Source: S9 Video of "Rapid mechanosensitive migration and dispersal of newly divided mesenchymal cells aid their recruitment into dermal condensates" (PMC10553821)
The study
The authors film mesenchymal cells in cultured embryonic mouse and chicken skin, and in whole mouse embryos, tracking dividing and non-dividing cells. They also test what mechanical stretch and WNT secretion do to cell division and movement.

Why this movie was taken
It belongs to the stretching experiments, in which relaxed and stretched skins are compared. Embryonic day 13.5 mouse skin was dissected, left floating for 20 min to relax, then stretched by hand with forceps onto a nitrocellulose filter to about twice its length along one axis. Here the stretch is along the dorsolateral axis (vertical arrow); anterior is left and posterior right. No drug treatment is mentioned. The skin carries TCF/Lef::H2B-GFP, which labels mesenchymal cell nuclei (green). Single panel, confocal, imaged at 10 min intervals; the printed clock (read as h:min:s) runs from 00:00:00 to 03:30:00. Magenta circles added by the authors mark nuclei undergoing mitosis. Some frames may be repeated or held. Scale bar 100 µm.

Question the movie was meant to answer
How do mesenchymal cells divide in skin stretched along one axis, and is there any relation to the direction of stretch?

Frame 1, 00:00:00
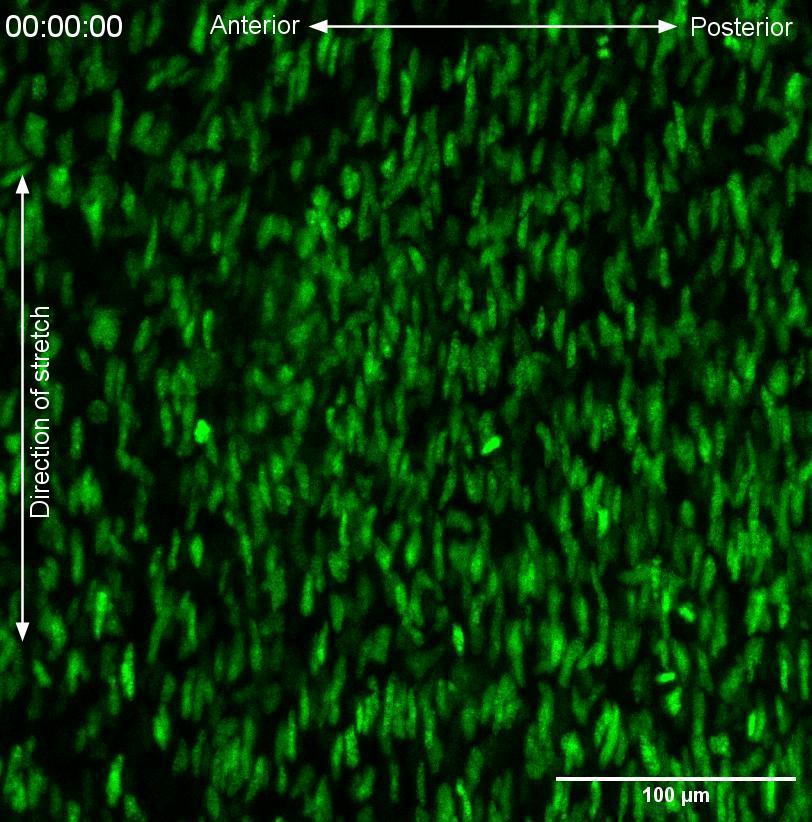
The dermal mesenchyme of embryonic mouse skin is a population of fibroblast-like cells in a deformable extracellular matrix, which underlies the epidermis and gives rise to the dermis and hair follicle condensates. The TCF/Lef::H2B-GFP reporter is driven by WNT/β-catenin signalling and puts GFP on histones, so we see chromatin but not cell outlines, membranes or spindles. Because H2B-GFP is stable, its brightness reflects accumulated signalling and chromatin compaction more than WNT activity at this moment.

The experiment asks whether tension gives dividing cells a direction. A metaphase plate lies across its spindle, so plate orientation and the later separation of daughter chromatin reveal the division axis.

The tissue is already mechanically polarised: most interphase nuclei are elongated roughly along the dorsolateral stretch, probably because strain passes through matrix and cytoskeleton to the nucleus, though a single frame cannot exclude some earlier alignment. A few cells appear to be in mitosis, with small, bright, condensed chromatin. One compact bar in the posterior half lies nearly across the stretch, as expected of a metaphase plate with its spindle along the stretch; others are oblique. Near the posterior top, two small bright bodies spaced along the stretch could be separating chromatids, or fragments of a dying nucleus. Later frames must settle these identities and any directional bias.

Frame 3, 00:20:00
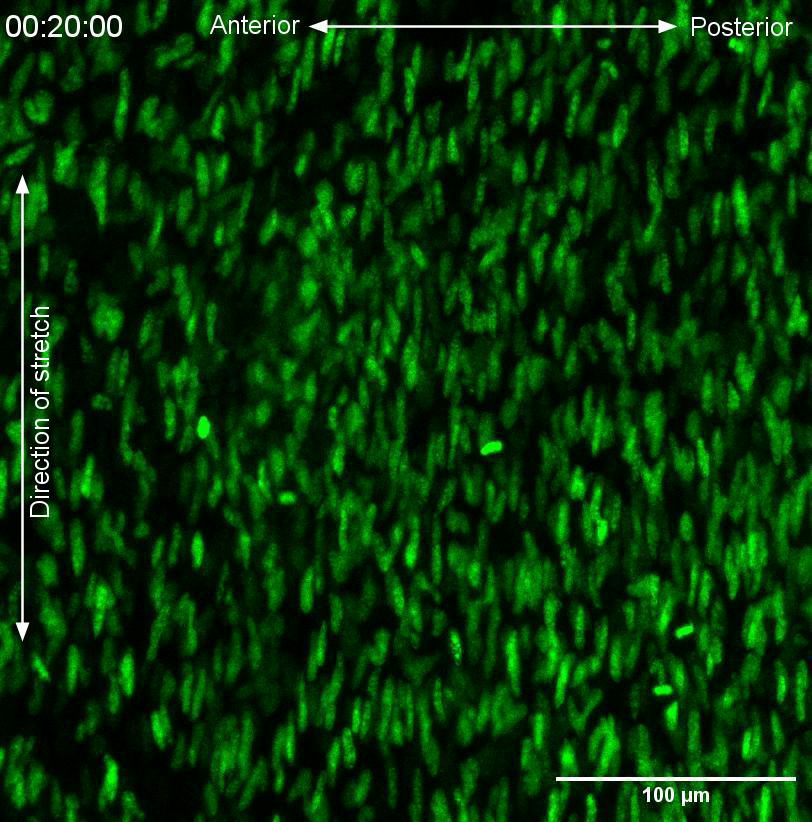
Dividing fibroblasts are turning their mitotic apparatus toward the stretch axis before separating their chromosomes. The central oblique plate swings closer to perpendicular to the stretch. A second condensed mass, in the posterior part of the field, passes from an oppositely tilted clump into a crisp, only slightly tilted plate, consistent with late chromosome congression as well as rotation. Its neighbour, already across the stretch, holds that orientation for 20 min without splitting, as a cell in metaphase would. Another short bar, probably a new plate, appears across the stretch in the anterior half.

Underneath, cortical dynein pulling on astral microtubules probably rotates the spindle, guided by an elongated cell shape or tensed adhesions; neither is labelled here.

The paired bodies at the posterior top move from about 5 to 10 µm apart, mostly along the stretch, then dim. This favours anaphase and telophase over fragmentation. One compact anterior body remains elongated along the stretch, so alignment is not uniform, if it is a plate.

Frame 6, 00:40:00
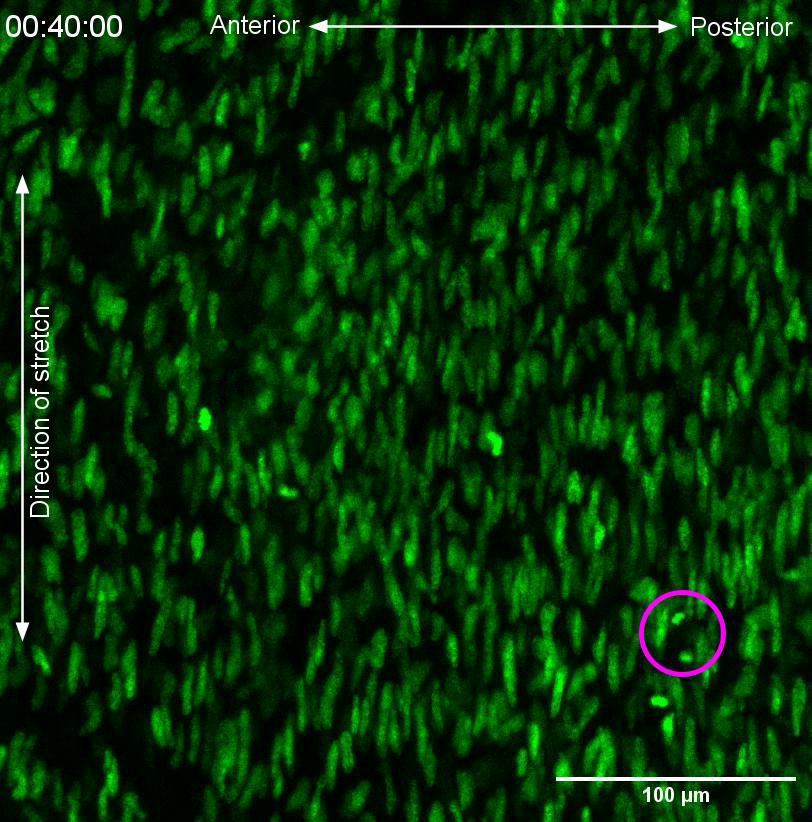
The circled fibroblast has committed to anaphase and is sending its chromatids apart almost along the stretch. Its slightly tilted plate was still intact at 00:30. By 00:40 it has become two small, condensed masses about 17 µm apart, roughly 10-15° off the stretch axis, so plate orientation predicted division direction here. Underneath, APC/C activation probably let separase cleave cohesin. A gap this wide suggests spindle elongation and cell lengthening as well as kinetochore-driven movement, although the spindle and membrane are unlabelled.

Its neighbour remains a plate across the stretch after 40 min, so reaching that orientation does not by itself trigger anaphase; a few unattached kinetochores could still be holding the checkpoint.

The central cell corrects my earlier account of steady turning toward alignment: its plate broadens, then becomes an irregular bar closer to parallel with the stretch. The spindle is probably rocking or tilting through depth. The anterior compact body also stays elongated along the stretch, undivided.

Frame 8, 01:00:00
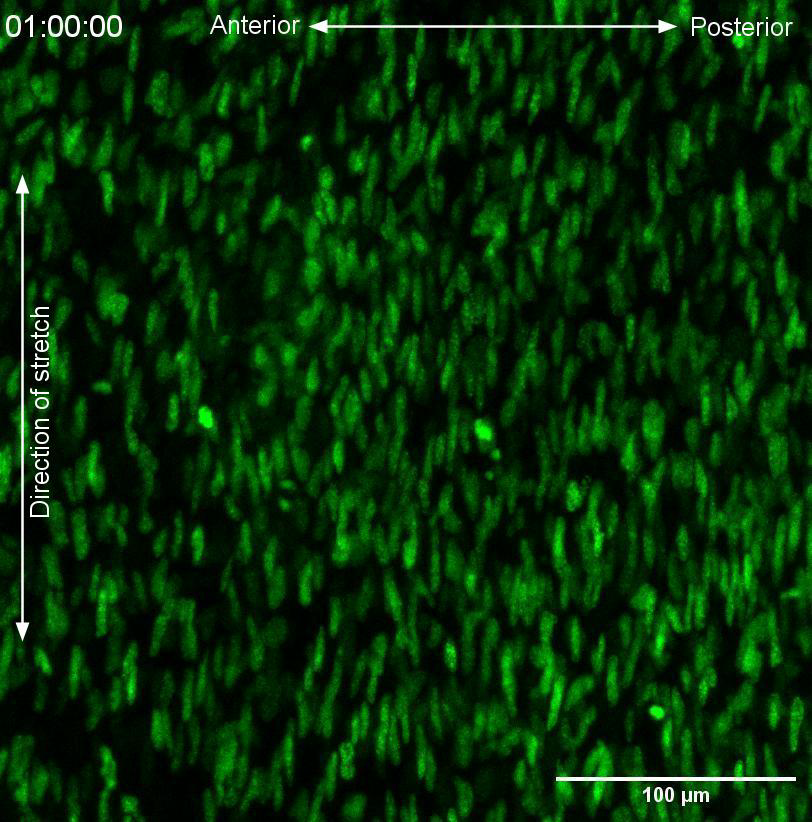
A second fibroblast has now segregated its chromosomes along the stretch. The anterior-half plate lay across the stretch through 00:50, then by 01:00 was replaced by two small, dimmer masses about 8 µm apart, stacked nearly along the stretch. This looks like anaphase, caught at a smaller separation than in the circled cell. Its spindle was apparently oriented before anaphase began, so it needed little late correction.

The circled cell's daughters keep parting along the same line, to about 24 µm at 00:50, while they dim and lengthen into shapes like their interphase neighbours, as expected if their chromatin is decondensing.

The central cell needs reinterpreting: it has shed two small round chromatin bodies, up to about 19 µm from a persistent compact mass. These unequal pieces suggest apoptosis or failed mitosis, so its earlier "rotation" is weak evidence for spindle alignment. The posterior neighbour's plate tilts, then becomes shorter and rounder without dividing, possibly tipping in depth. The anterior compact body is also undivided after an hour, but it has begun to turn: it lay along the stretch until 00:40 and is about 20° off it by 01:00. That favours a slow metaphase plate whose spindle started across the stretch over an arrested or pyknotic cell.

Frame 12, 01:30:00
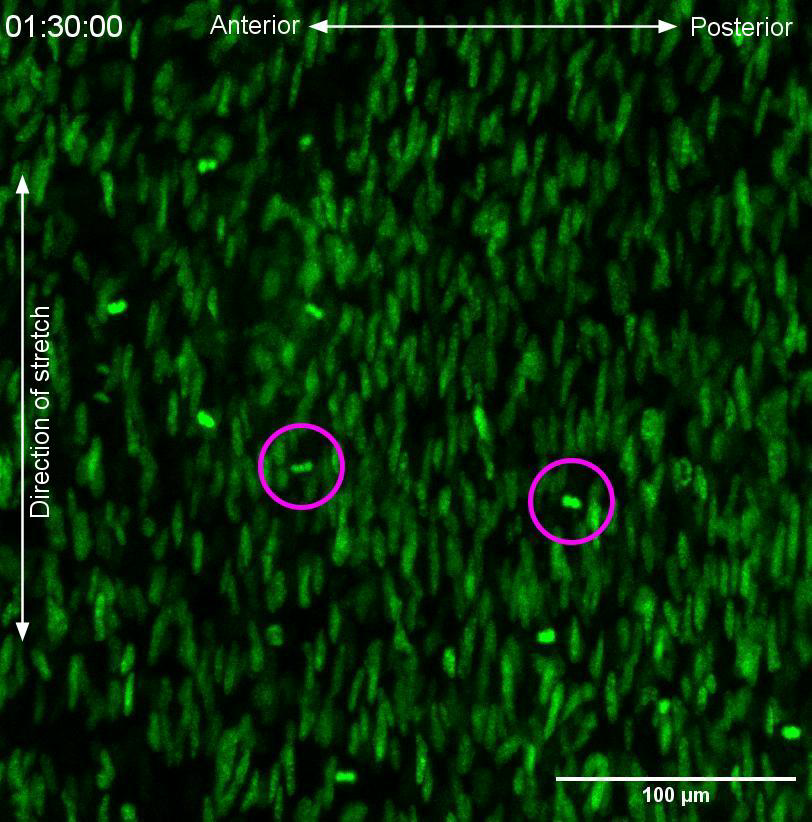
The stretched mesenchyme now has a wave of cells in mitosis, and most have a plate lying across the stretch within about 10 min of condensing. About nine plates are visible at 01:30, roughly three times as many as at 01:00, and all but two lie within about 25° of perpendicular, including both circled cells. The posterior circled nucleus goes from grainy at 01:00 to a ragged prometaphase clump at 01:10 and a plate by 01:20. A lower neighbour's clump, longer along the stretch at 01:20, becomes a transverse plate in 10 min. The spindle is therefore probably oriented during congression.

The two oblique plates differ in origin. One is the anterior compact body, which has turned steadily from about 20° off the stretch at 01:00 to about 50°, so it behaves as a live plate still reorienting after 90 min. The other, in the anterior half, forms from a nucleus that already leaned about 35-40° before condensing, and its plate lies roughly square to that lean; the cell's own long axis may be its cue.

Near the anterior edge, a transverse plate splits into two masses that move from about 8 to 12 µm apart along the stretch, a third case where the plate predicts the division axis.

Stretch may promote G2 exit, as Piezo1 does in stretched epithelia [PMC10530101], but chance clustering is possible without relaxed skin. The central mass draws out along the stretch, its fate unresolved.

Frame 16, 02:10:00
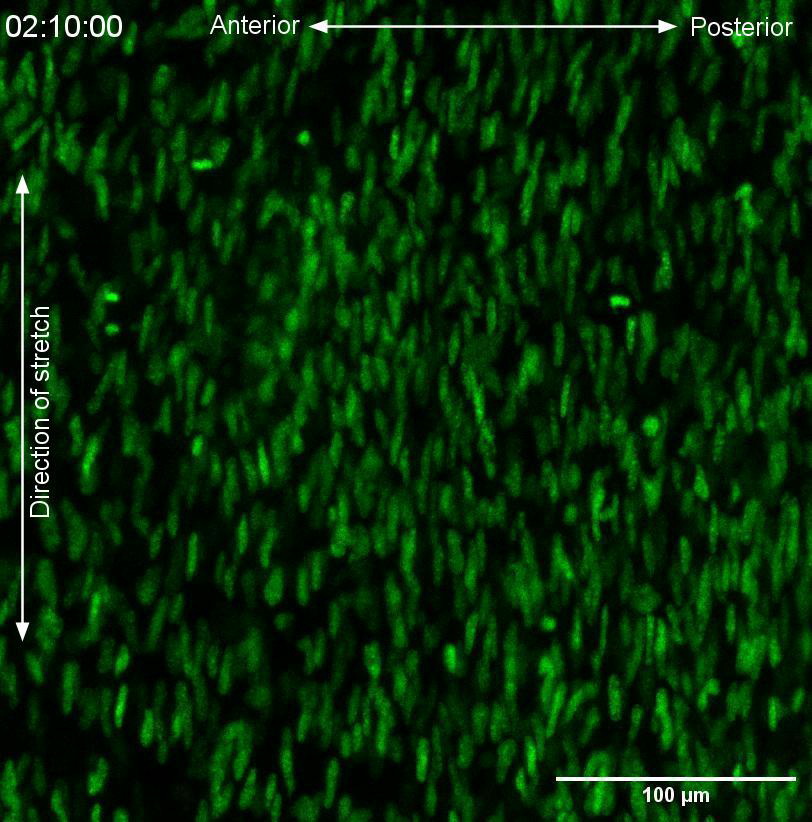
The wave of mitotic fibroblasts has gone through anaphase, and most cells have placed their daughters almost along the stretch. Both circled cells split by 01:40, their chromatids about 15 and 9 µm apart and within roughly 15° of the axis. Six others follow by 02:10 with similar alignment.

One of these is the anterior compact body, which does divide after at least 100 min condensed. Its plate turns on to about 57° from the stretch by 01:40, and at 01:50 its chromatids lie only about 13° off the stretch, separating from about 12 to 19 µm by 02:00. Its rotation may simply have continued up to anaphase, or anaphase elongation along a long, constrained cell may have finished the correction; frames 10 min apart cannot separate these. Mouse epidermal cells can also reorient as late as telophase [PMC6959978].

The other oblique anterior cell is not corrected. Its chromatids part at about 34° to the stretch at 01:50 and stay near that angle at 02:00, matching both its plate and the earlier lean of its nucleus. The axis of the individual cell may therefore outrank the overall stretch.

Metaphase length varies: one new posterior plate splits within 10 min, whereas another near the anterior edge waits about 40 min, perhaps until its checkpoint is satisfied. At 02:10 two clear plates remain, both nearly transverse, and a posterior cell that held a transverse plate from 01:40 now shows a rounder mass. This suggests a passing burst rather than sustained mitotic entry. The central mass fades into a thin streak without an organised division.

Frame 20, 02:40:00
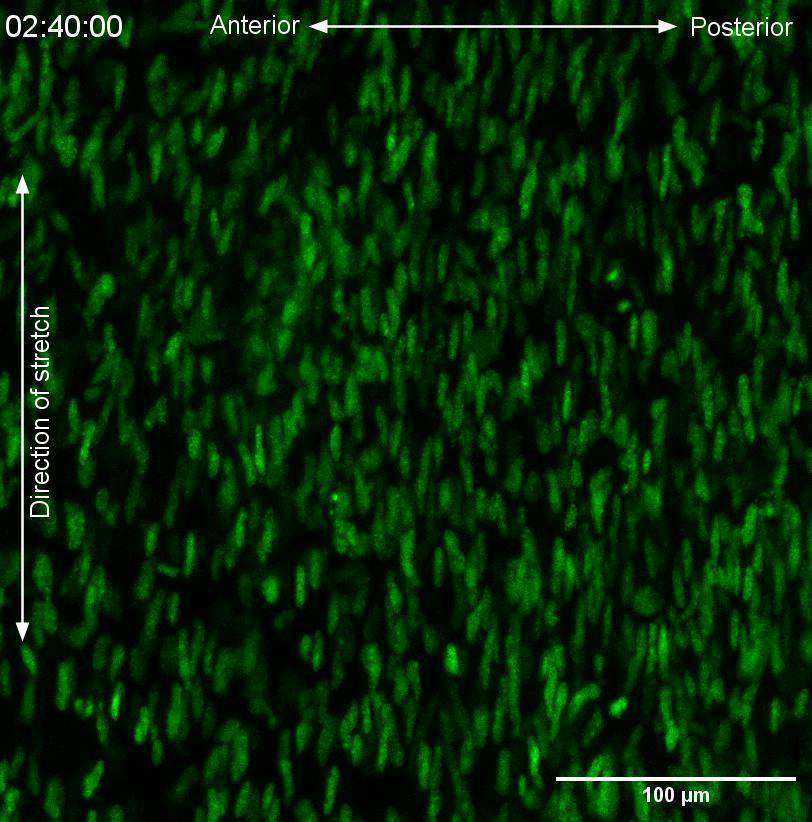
The remaining mitotic fibroblasts are finishing their divisions along the stretch. The circled anterior cell held a plate across or nearly across the stretch for about an hour, from 01:10, and by 02:20 its chromatids lie about 13 µm apart, almost exactly on the stretch axis. The circled posterior cell had a transverse plate from 01:40 to 02:00 and a rounder mass at 02:10. Ten minutes later its chromatids lie about 17 µm apart, roughly 12° off axis. The round mass was probably the plate tipping in depth or beginning to separate, so here again a transverse plate came before an aligned division.

The other posterior plate waits until after 02:30, tilting slightly beforehand, and its daughters at 02:40 are offset in the direction that tilt predicts, about 20° off axis. Spindle rocking just before anaphase can therefore carry through to the division.

The daughters near the anterior edge move from about 13 to 18 µm apart, then dim and lengthen as chromatin decondenses. Few new mitoses replace these, supporting a passing burst. In the lower posterior region a nucleus has condensed into a bar that lay nearly along the stretch at 02:30 and is oblique at 02:40, so it may be a plate turning as it forms; a fainter nucleus in the lower anterior region is also condensing.

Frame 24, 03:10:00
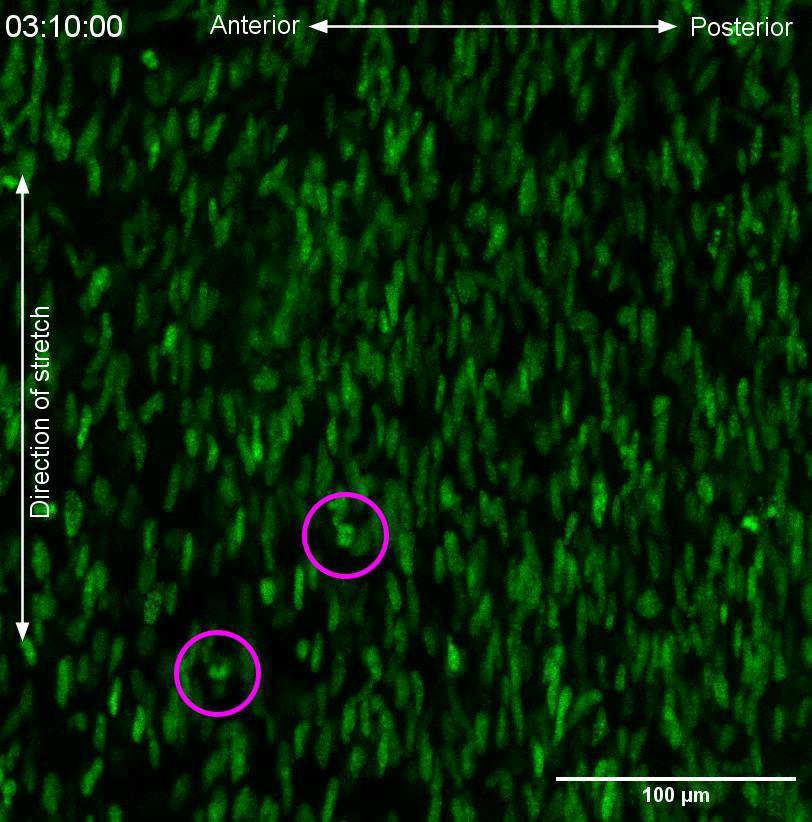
Fibroblasts go on dividing along the stretch while more enter mitosis, which corrects my idea that the burst was simply passing. By 03:00 three cells that were condensed at 02:50 have split into chromatids about 19-21 µm apart: one in the lower anterior region and one in the posterior half, both from transverse plates and within about 12° of the stretch, and the oblique lower posterior cell. That last cell is the most informative. Its chromatin bar lay lengthwise at 02:30, then turned to about 48° at 02:40 and 66° at 02:50, and its daughters part only about 2° off the stretch, so its spindle rotated into line during the half hour before anaphase.

The central circled cell looks like an ordinary nucleus until 02:50, then by 03:00 has a compact bar about 8 µm long across the stretch. At 03:10 its chromatin is broader and lobed, which could be early anaphase or a plate tipping in depth. Fragments beside it were already present at 02:40 and probably come from another, dying cell. The lower circled cell condenses into a grainy clump at 03:00 and a transverse plate by 03:10, and a cell at the anterior edge has held a nearly transverse plate since 02:50.

Two anterior nuclei become speckled while still elongated along the stretch, probably in prophase, so the cells carry a directional shape cue into mitosis. Near the anterior top, a nucleus leaning about 25° condenses into an oblique clump. A posterior nucleus has broken into a row of round dots, suggesting apoptosis.

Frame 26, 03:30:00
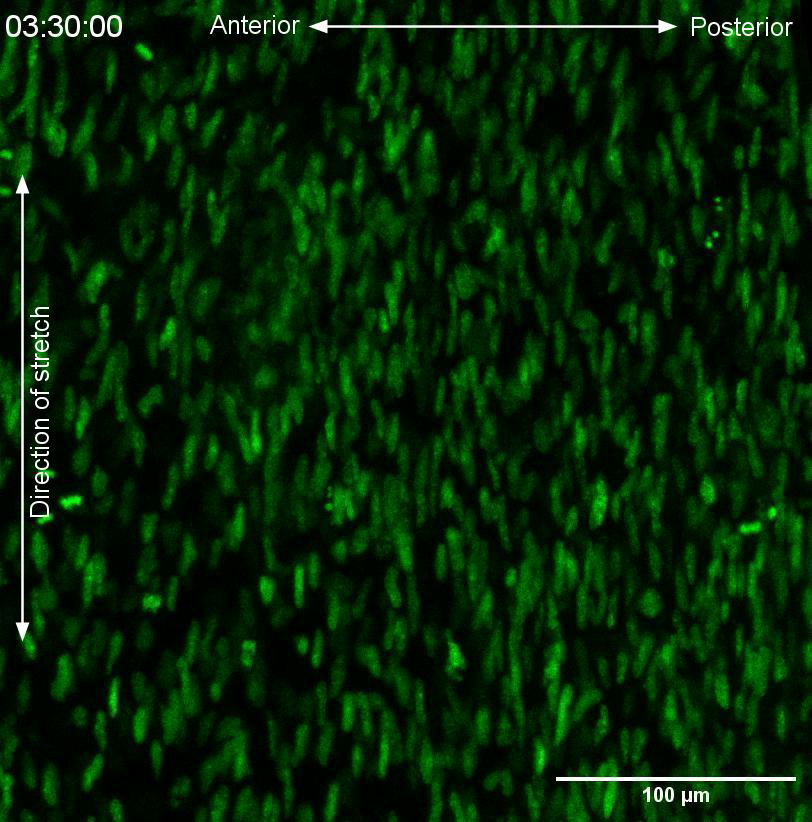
The fibroblasts keep entering mitosis and dividing along the stretch to the end of the movie. By 03:20 both circled cells have segregated their chromatids. The central pair lies about 17 µm apart, roughly 15° off axis, and the lower pair about 11 µm apart and within 5°. By 03:30 two more cells at the anterior edge have split, their chromatids about 15 and 18 µm apart and almost exactly along the stretch, the second partly hidden behind the printed label.

The two speckled anterior nuclei do enter mitosis. One rounds into a clump, then becomes a nearly transverse plate; the other forms a transverse bar in 10 min, then broadens. A posterior plate is also transverse. The plate near the anterior top stays about 45° oblique, and it lies across a line leaning the same way as that cell's nucleus did before it condensed. Interphase shape thus predicts the plate in aligned and misaligned cells alike, perhaps through adhesions that persist during rounding; in cultured cells, chromatin signals patterning the cortex can also do this without a fixed memory [PMC7521479].

The fragmented posterior nucleus remains as round dots. The movie shows strong alignment with stretch, but proving that stretch causes it requires relaxed skin.

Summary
Dermal fibroblasts in the stretched skin divide mostly along the stretch, and interphase nuclei are already elongated along it at 00:00, about four in five of the elongated ones within 20°. H2B-GFP shows only chromatin, so the spindle is inferred from plates and separating chromatids. The first circled cell divides at 00:40, its chromatids about 17 µm apart and 12° off axis, and an anterior cell follows by 01:00. About nine plates are present by 01:30, most lying across the stretch; between 01:40 and 02:10 most of these cells segregate their chromatids close to the stretch axis. Mitoses thin out by 02:30 but do not stop: three cells divide by 03:00, two more by 03:20 and two by 03:30. Daughter chromatin dims and lengthens within tens of minutes, consistent with decondensation. A few cells fragment instead, and one posterior plate shrinks without a resolved division.

In other cells, elongated shape and adhesions guide cortical dynein, which pulls astral microtubules and turns the spindle; chromatin signals can also pattern the cortex along the interphase long axis [PMC7521479]. Either probably operates here, but cortex, adhesions and microtubules are unlabelled.

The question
The fibroblasts divide preferentially along the stretch: of 23 resolved anaphase pairs, 22 lie within about 20° of it and 15 within 10°. Clear examples are the pair at 00:40, both circled cells by 01:40, the circled pairs by 02:20 and 03:20, and the anterior-edge pairs at 03:30. Transverse plates usually precede such divisions. Exceptions are an anterior cell that divides about 34° off the stretch at 01:50 and the plate near the anterior top, still about 45° oblique at 03:30.

The movie answers the relation to direction clearly for this skin, but only partly answers whether stretch causes it. The angles are estimates from one plane, divisions through depth are missed, and relaxed skin and skin stretched along the other axis are needed.

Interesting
1. Some plates start badly aligned and still give aligned divisions. The anterior compact body lay along the stretch until 00:40, turned to about 57° by 01:40, and at 01:50 gave chromatids only 13° off. The lower posterior cell turned from near the stretch at 02:30 to about 66° at 02:50 and divided about 2° off by 03:00. Spindle rotation through metaphase, finished in anaphase or later as in epidermis [PMC6959978], could explain this. Moderately sure, from two cells; image membrane and tubulin every minute in 3D, and perturb LGN/NuMA or myosin.

2. Of the 23 pairs, four appeared from 00:00 to 01:20, nine between 01:40 and 02:10, and ten spread over 02:20 to 03:30. Stretch might release G2 cells, as Piezo1 does in epithelia [PMC10530101]; stretched frog epithelium also shows a burst of division [PMC6381790]. Chance or focal drift could explain this one. Low confidence; count mitoses across replicate stretched and relaxed skins using FUCCI, with Piezo1 inhibition.

3. Both clear exceptions came from nuclei that already leaned off the stretch, about 37° and 25°, and each plate or division axis leaned the same way. The cell's own shape, rather than tissue tension itself, may be the immediate cue, with stretch acting by elongating most cells. Low to moderate confidence, from two cells; compare each division with its cell's outline before rounding, in stretched and relaxed skin.

